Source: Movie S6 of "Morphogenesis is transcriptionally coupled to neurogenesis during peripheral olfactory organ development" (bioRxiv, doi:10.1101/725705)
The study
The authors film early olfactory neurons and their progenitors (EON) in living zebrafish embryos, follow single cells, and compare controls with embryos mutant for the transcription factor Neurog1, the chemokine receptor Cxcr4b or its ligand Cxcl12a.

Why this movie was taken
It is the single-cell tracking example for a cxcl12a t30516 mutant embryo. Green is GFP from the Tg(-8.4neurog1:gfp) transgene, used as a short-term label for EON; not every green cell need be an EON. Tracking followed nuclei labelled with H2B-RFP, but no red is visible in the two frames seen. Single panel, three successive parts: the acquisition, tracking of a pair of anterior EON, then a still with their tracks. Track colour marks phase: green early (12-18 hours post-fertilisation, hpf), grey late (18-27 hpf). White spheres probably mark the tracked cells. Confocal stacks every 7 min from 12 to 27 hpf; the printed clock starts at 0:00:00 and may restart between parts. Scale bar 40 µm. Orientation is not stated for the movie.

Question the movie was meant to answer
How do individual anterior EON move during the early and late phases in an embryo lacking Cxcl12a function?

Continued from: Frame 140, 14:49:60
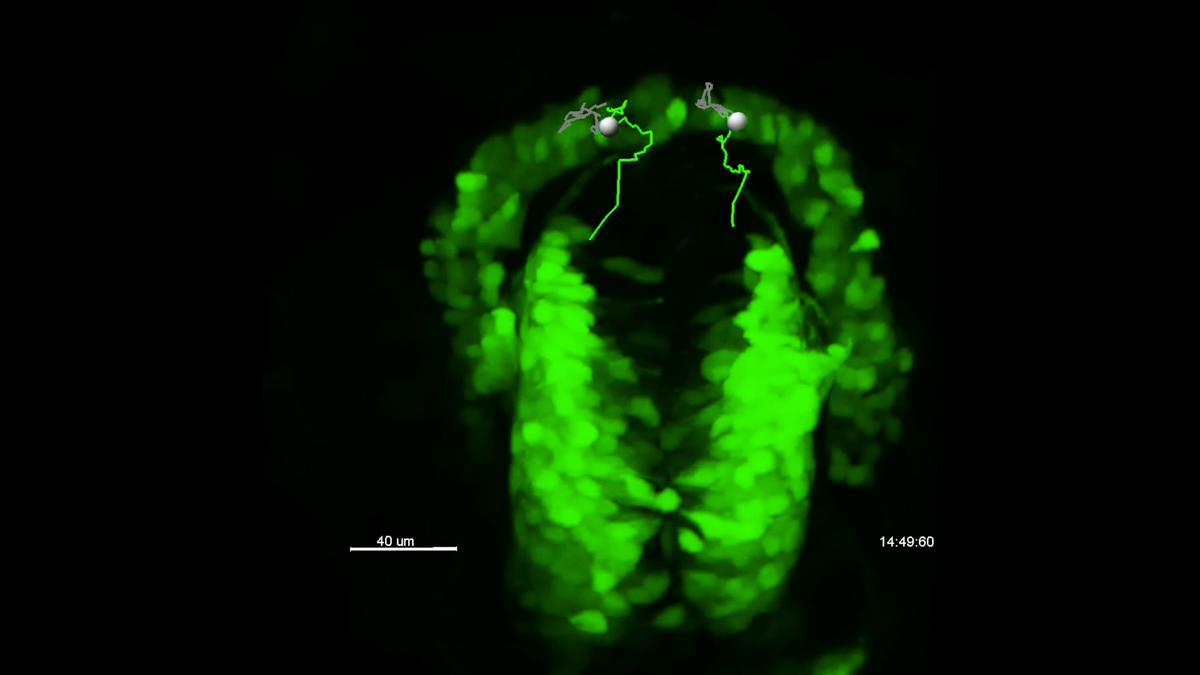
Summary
In zebrafish, early olfactory neurons (EON) normally converge along the head axis into compact placodes by about 22 hpf (PMC11666240), using Cxcl12a-Cxcr4b signalling (PMC10463262). In this cxcl12a mutant, neurog1 reporter activity is scattered at about 12 hpf, then concentrates by 15.4 hpf in an arch and two flanking bands around the forebrain. The study's control movie has bands but never a front arch, so the arch probably holds EON that failed to move back. Gene activation, probable division and local rearrangement proceed without Cxcl12a function. From about 16.7 hpf, a second domain strengthens inside the brain and spreads forward, with radially stretched cells and, later, probable axons along the brain edge, as in the control. Some rear cells move forward, one by about 11 µm near 23 hpf, but at about 20.6 hpf the reporter-positive territory still spans about 150 µm of head axis, against about 80 µm in the control, and it is no shorter at the end. The two tracked anterior EON shift forward early, much of it shared with neighbouring tissue, then jostle within the front arch. Motility and differentiation thus continue while assembly fails.

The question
The movie shows clearly how this pair moved. Early, both travelled mainly forward along paths that turned and looped after a straight start; late, each wandered within roughly 15-18 µm. They ended about 40 µm ahead of their starts, without sustained backward migration. The final track still (second 14:49:60) shows this best, with tracking frames 0:00:00, 3:34:50 and 8:11:02. Early forward drift is not itself the defect, because some control anterior EON also go up to about 20 µm forward. The difference is the turn back: control cells then move backward and outward, by 25-40 µm between about 18 and 22 hpf, and end 25-55 µm behind their starts. In the study's cxcr4b mutant movie, anterior EON also drift forward early, by 20-30 µm, but move 35-40 µm backward and outward later, so this cxcl12a embryo looks more severe. The likeliest reading is lost direction with motility retained. Head growth or drift contaminates all tracks, and each genotype is one embryo, so the difference in severity and the exact phase affected remain unproven.

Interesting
First, the marginal bands look dimmer at 14:49:60 than at 8:38:14. The brain domain seems to stay bright, but much of it is clipped at the top of the display range, and it too dims at the end, so it cannot exclude bleaching or a change in imaging depth. Olfactory cells may be ending neurog1 transcription, with GFP diluted or decaying. Confidence is low; neurog1 in situ hybridisation and a destabilised reporter would test it.

Second, strongly reporter-positive marginal cells apparently divide (about 5:15, and about 5:37 in the tracking part). High neurog1 expression may not mean cell-cycle exit. Confidence is moderate; H2B-RFP, phospho-histone H3 and lineage tracing with neuronal markers would test it.

Third, one axon-like strand beside the brain lengthened, then broke up or left view by 10:08, whereas later filaments along both brain edges thickened. Similar arcs appear from about 23.4 hpf in the control movie, one with an inward spur, so these tracts probably form without Cxcl12a. Separately, one tracked EON repeatedly carried a thin process toward the brain, like the protrusions of converging cells or brain-anchored axons (PMC5561127), yet it did not travel back. Confidence is low for the first strand's identity and moderate that the later filaments are axons. Sparse membrane labelling and acetylated tubulin staining would show their source.

